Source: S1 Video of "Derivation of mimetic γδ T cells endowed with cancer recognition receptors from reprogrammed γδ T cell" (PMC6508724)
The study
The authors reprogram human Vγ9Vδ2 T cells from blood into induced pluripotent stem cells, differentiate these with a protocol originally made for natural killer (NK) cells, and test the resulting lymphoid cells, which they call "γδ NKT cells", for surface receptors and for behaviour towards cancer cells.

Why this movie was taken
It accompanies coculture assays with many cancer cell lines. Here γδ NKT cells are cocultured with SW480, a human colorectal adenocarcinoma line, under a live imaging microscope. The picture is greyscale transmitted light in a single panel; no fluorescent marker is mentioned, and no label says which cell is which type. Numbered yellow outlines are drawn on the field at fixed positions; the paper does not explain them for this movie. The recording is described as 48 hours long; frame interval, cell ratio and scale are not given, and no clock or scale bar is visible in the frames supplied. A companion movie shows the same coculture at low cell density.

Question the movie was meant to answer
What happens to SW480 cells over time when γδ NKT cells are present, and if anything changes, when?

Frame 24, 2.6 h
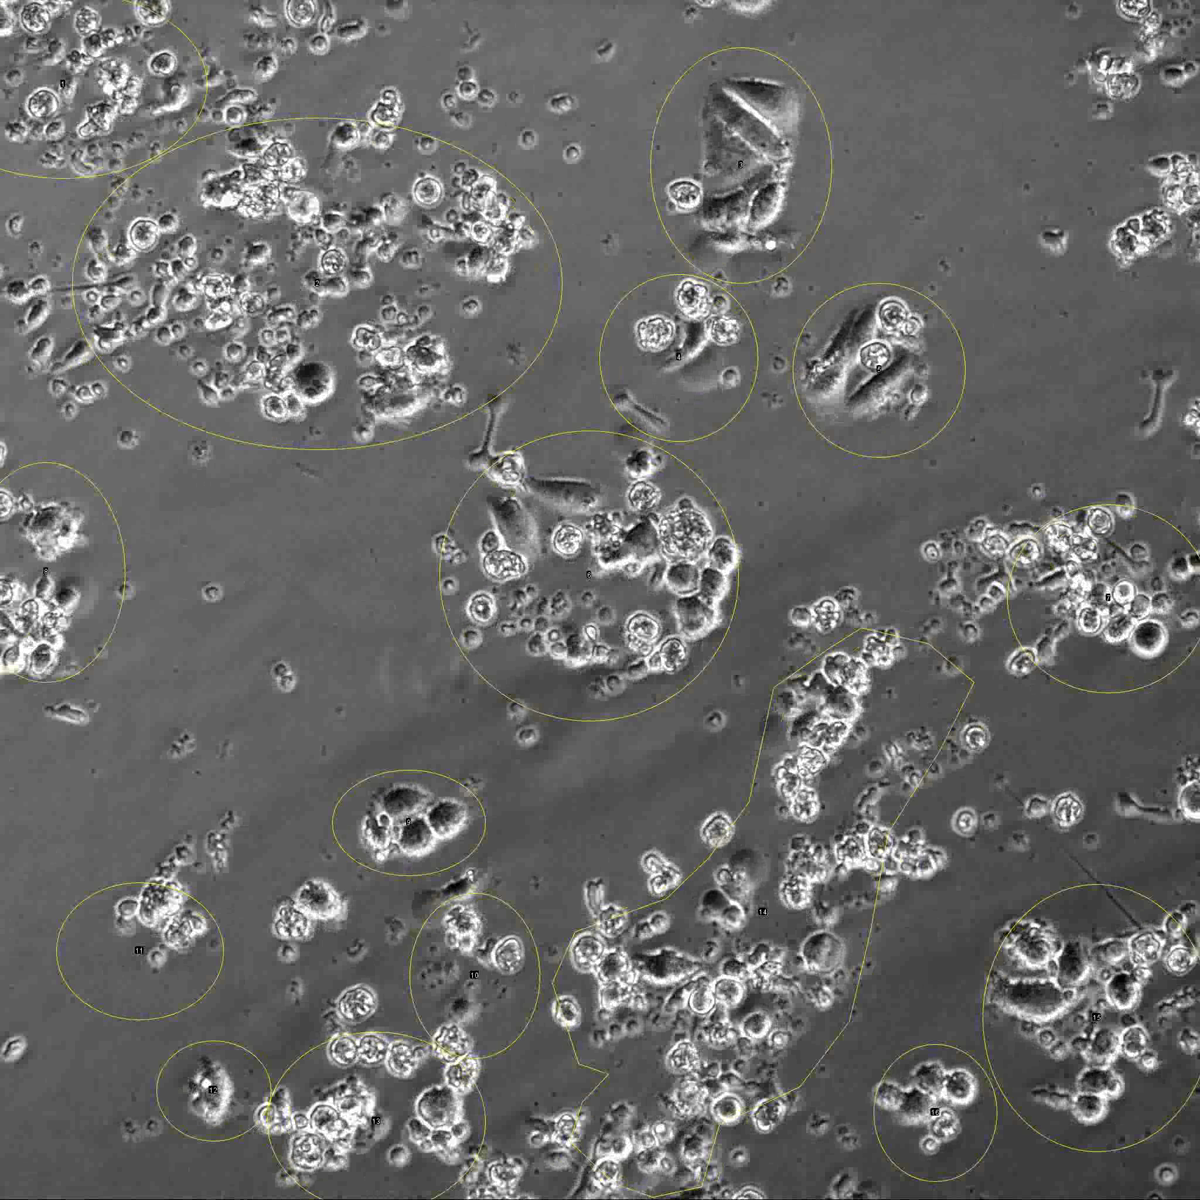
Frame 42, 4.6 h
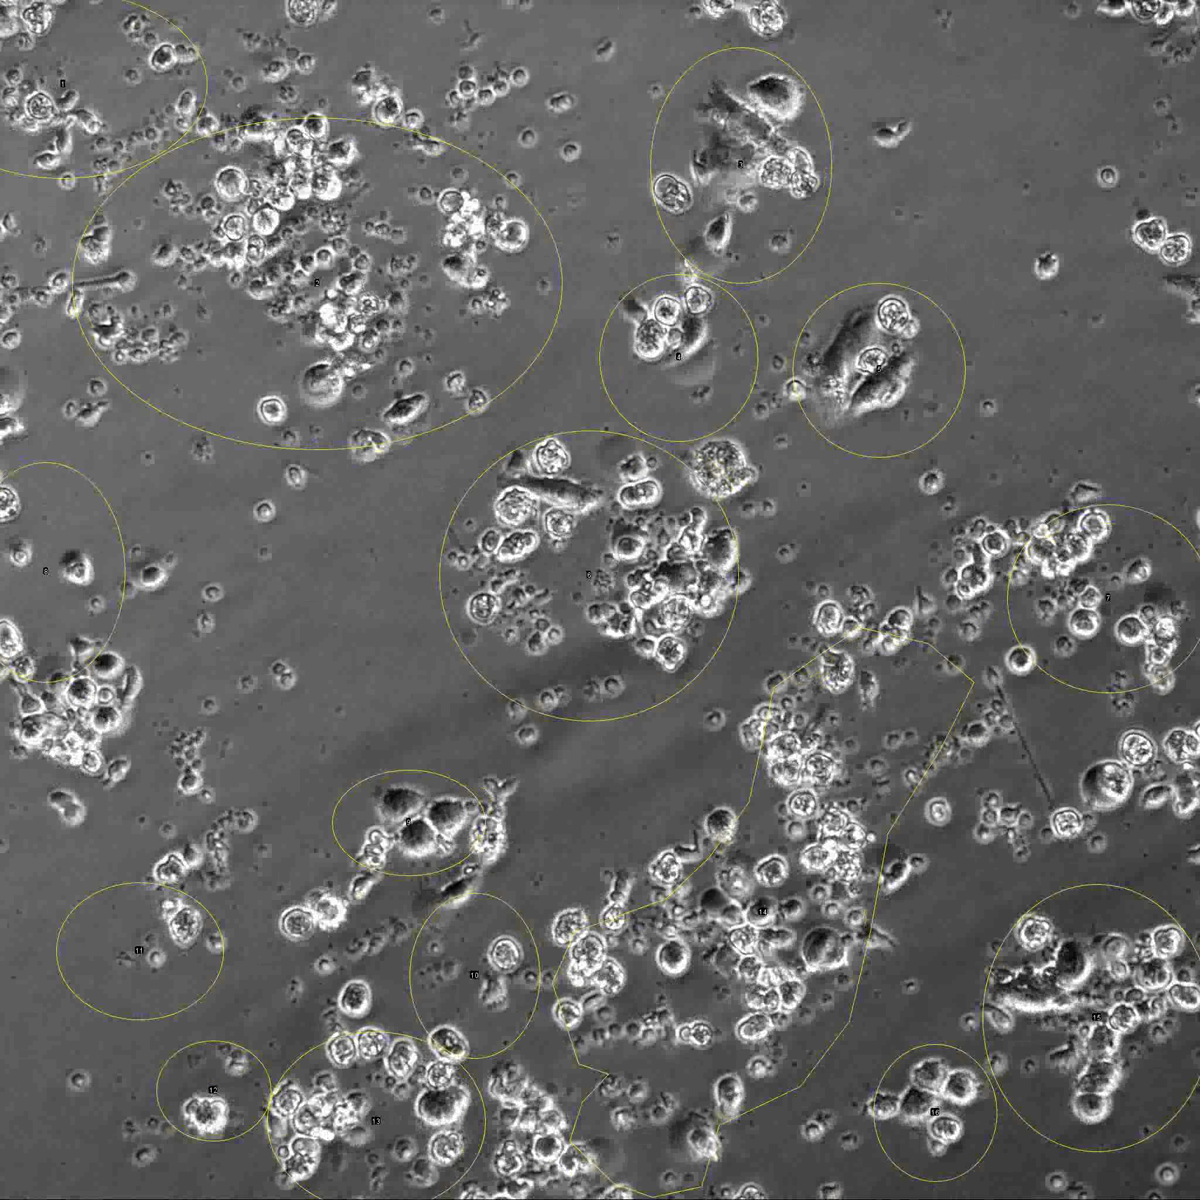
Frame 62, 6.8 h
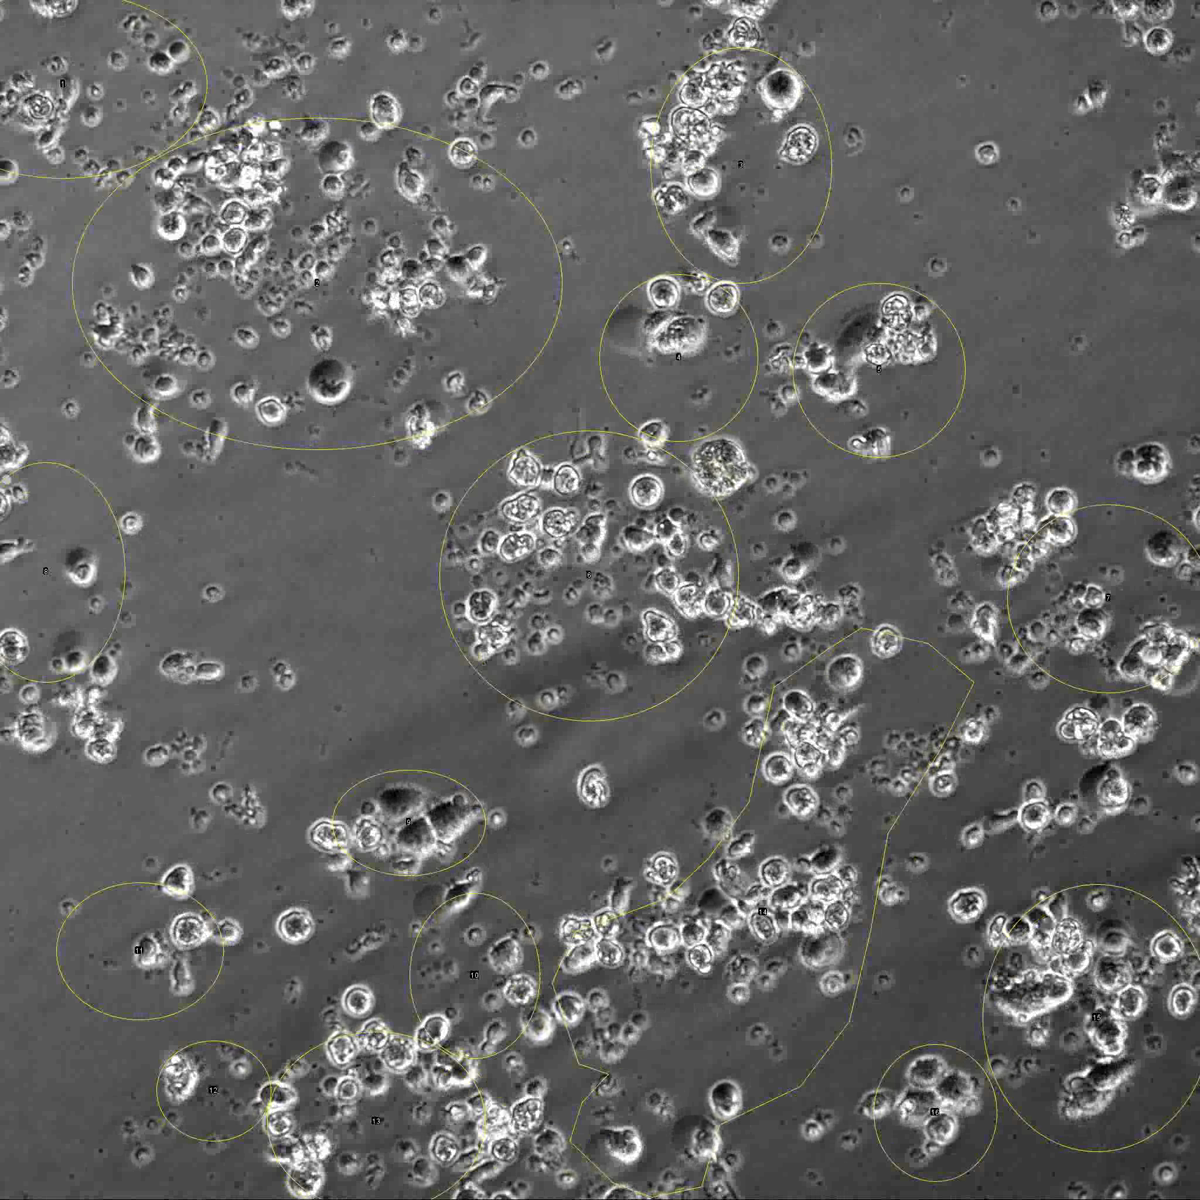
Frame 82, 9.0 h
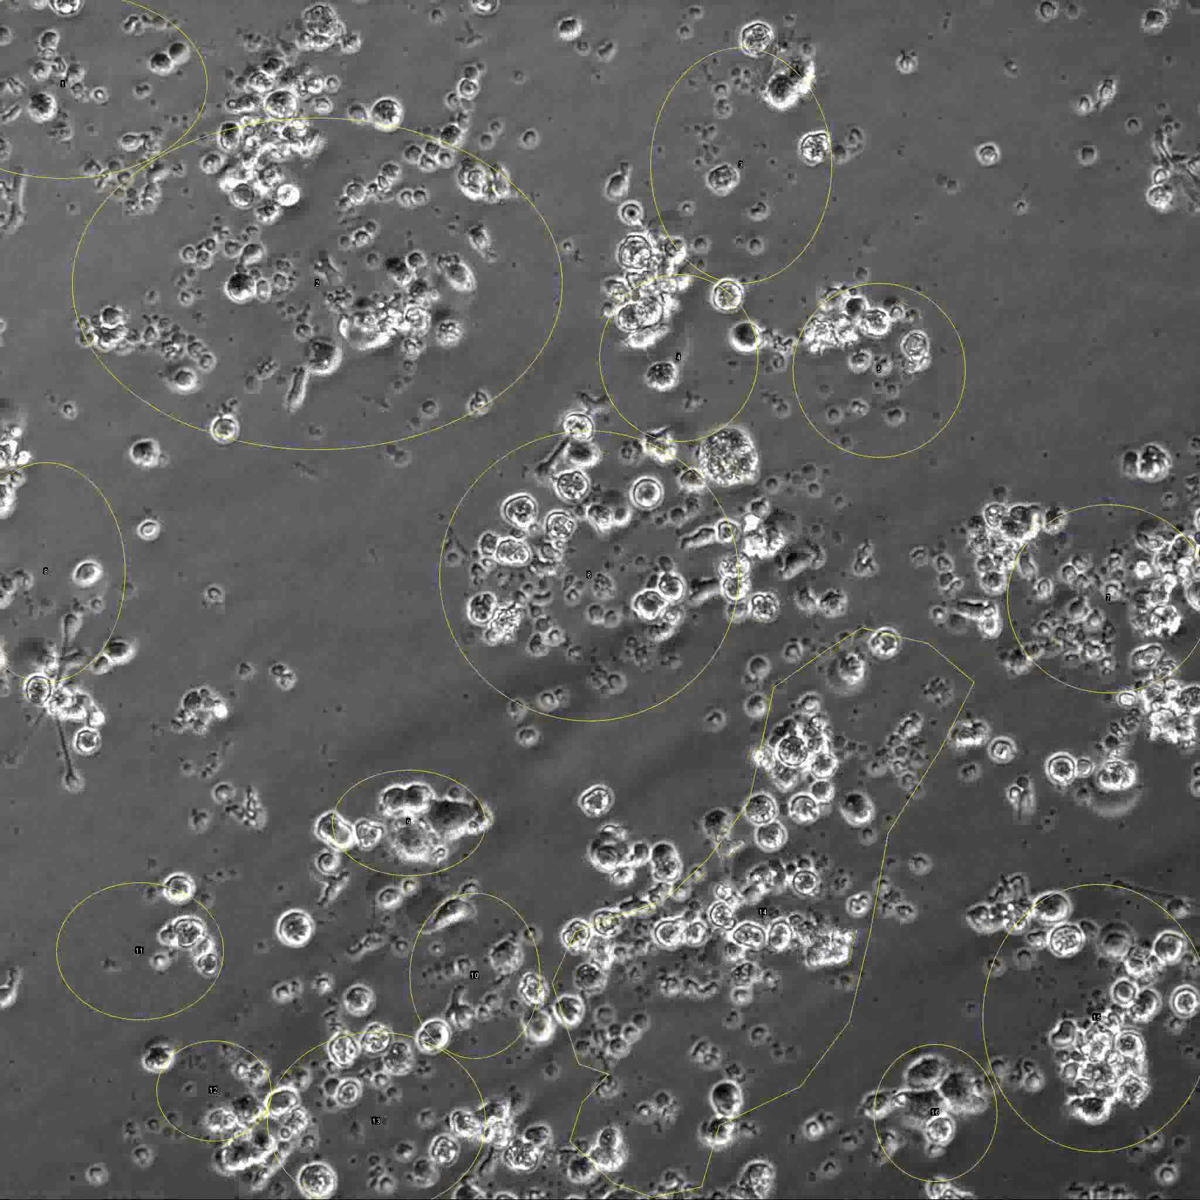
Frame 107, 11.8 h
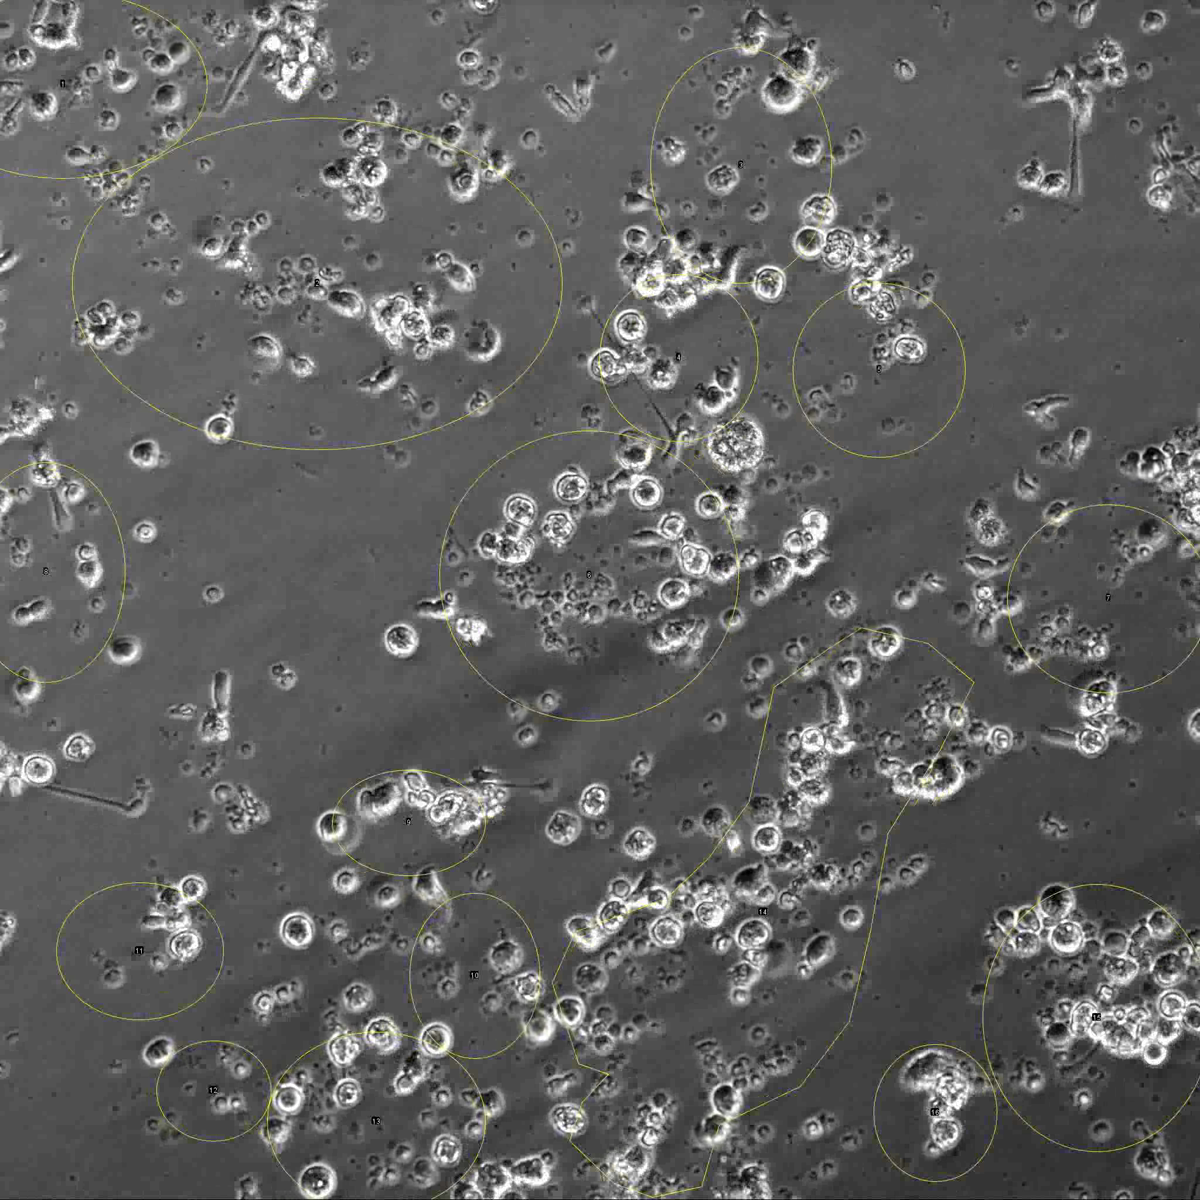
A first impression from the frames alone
Straight shafts repeatedly form three-armed Y junctions with wide angles. Seen: Y- or V-shaped shafts with straight arms at 1.3 h, 20.5-20.9 h, 32.5-32.9 h and 45.2 h; at 32.9 h three arms meet at one point without a large clump there. The notes mention one branched shaft but not the recurring geometry. Inference: straight arms meeting at a movable node would suit zipped tethers or cell processes under tension; alternatives are a lymphoid cell with three competing fronts or simple overlap of elongated cells. A motile lymphocyte normally keeps one front and one rear, so a stable multipolar form would be unusual.

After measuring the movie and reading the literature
Some rod-like cells fork into Y shapes
In a tumour-killing culture, a few very long, thin, mobile cells split one end to make a straight-armed Y, and in the three cases that could be followed the cell became a straight rod again once one arm was gone.

No label, cutting or force test is available, so cell identity and tension remain untested. What can be seen is this.

The Y shapes are real. All four windows named by the first reader hold a fork, and I found eight episodes: six in this film, two in the companion film. Three of the eight are partly hidden by clumps. Only three lasted about fifty minutes or more.

The clearest can be followed from birth. At about 20.4 h one rod in an empty patch of dish divides at its front; the new arms lengthen while the old shaft trails as a third. About fifty minutes later one arm is gone and the cell is a straight rod, which then forks again. In the companion film a compact four-pointed form opens into a Y that lasts about 106 minutes, its far tip splits and loses a branch, then the short third arm disappears and the other two line up.

In 23 fits from five episodes the arms were straight to about a pixel, with unequal angles from 71° to 168°. Random segments almost never passed the same test. Arm loss could be followed in three of eight episodes; the remaining pair opened from 120° to 179°, 141° to 177° and 168° to 177°. The last change is small. Distinct images are about ten minutes apart, because many file frames are repeats.

Tension is the best reading, since a fixed branch would be expected to keep its kink. It is not proven. The first cell crawled while it straightened, the angles are not those of equal pulls, and drift in the companion film could not be excluded by template matching.

Of the first reader's choices, overlap fails for the two clearest episodes, because the fork grows from one cell. Tethers between cells are unlikely there, because arms end in spread tips rather than cell bodies. A single elongated cell with competing fronts fits best. It is probably lymphoid: thin rods occur in the authors' purified lymphoid cells without cancer cells (Fig 3o). A myeloid or feeder cell remains possible.

The passages and figures examined do not discuss these shapes. Front splitting with one winner is described in neutrophils in forked channels and in dendritic cells; long attached tails occur in leukocytes with ROCK blocked. What is left as new is a small set of forks in the open, without imposed geometry or drugs. Membrane and nuclear labels, one image per minute, and cutting one arm would decide the rest.

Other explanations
1. Tip splitting and retraction without tension: about 25%. For: unequal angles, crawling during A1, slow sampling. Against: E opened from 141° to 177° in two images, and arms are straight to a pixel.

2. Crossing or touching shafts: about 5% for A1 and E; cannot be excluded for D1, D2 and F. For: shafts overlap nearby (297-299). Against: arms stop at the node and the fork grows from one shaft.

3. Zipped tethers between separate cells (offered by the first reader): about 10%; perhaps higher for C, with its thin fading arms near other cells. For: mobile node, straight arms. Against: spread free tips in A1 and E, no cell bodies at their ends.

4. Another cell type (dendritic or other myeloid cell, OP9-DLL1 feeder): about 25-30% for identity. Branched myeloid cells are well known. Against: rods in the purified lymphoid picture; a related protocol's product from other iPSC lines was CD45+ (unlike OP9) and CD14-negative.

5. SW480 spindle cells: under 5%; broad, nearly stationary spindles in S2 look different.

6. Fibres, crystals, hyphae: under 2%; shafts extend, move and vanish within one or two images.

7. Video artefact: under 2%; repeated frames only make identical pairs.

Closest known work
Nearest: PMC10150694 (opened, passages). Neutrophil-like cells split into two fronts at an obstacle, stretch, and one front retracts; it also cites front splitting of neutrophils in tissue. Same: split front, competition, single winner, proposed mechanical coupling. Differs: confined channels, imposed obstacle, another cell type. Left as new: forks on an open dish with no imposed obstacle or drug, in very long rods, with measured straight arms and realignment in three followed events.

PMC7265309 (opened, passages): dendritic cells put protrusions into several channels and retract all but one; loss of microtubule or contractile control gives elongation, entanglement, rupture. Differs: imposed geometry, dendritic cells.

PMC2808253 (opened, passages): T cells with ROCK blocked, as reported before for other leukocytes, grow long tails attached to the substrate; blebbistatin with nocodazole gives several protrusions. Same: long attached tail. Differs: drug-induced, no straight-armed Y in the passages read.

PMC5785702 (opened, passages): related iPSC-NK protocol; describes small round lymphoid cells, no branched rods in the passages read.

PMC7725310 (listing only): pseudopod start and stop. Elongated DOCK8-deficient lymphocytes are a lead from memory; the primary paper was not found.

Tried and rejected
Overlap of separate shafts: rejected for A1 and E by following their formation, not for D1, D2, F. Equal-tension 120° junction: rejected, angles 71-168°. Stage drift: rejected in S1, inconclusive in S2 because the template match was poor. Random-segment and jitter controls for the ridge fit passed. Another Y near the centre-left at frames 370-386: none seen. Not done: a full count of Ys per shaft, tracking of D1 into the straight shaft at 409, and fits of D2 and F. No control movie exists.

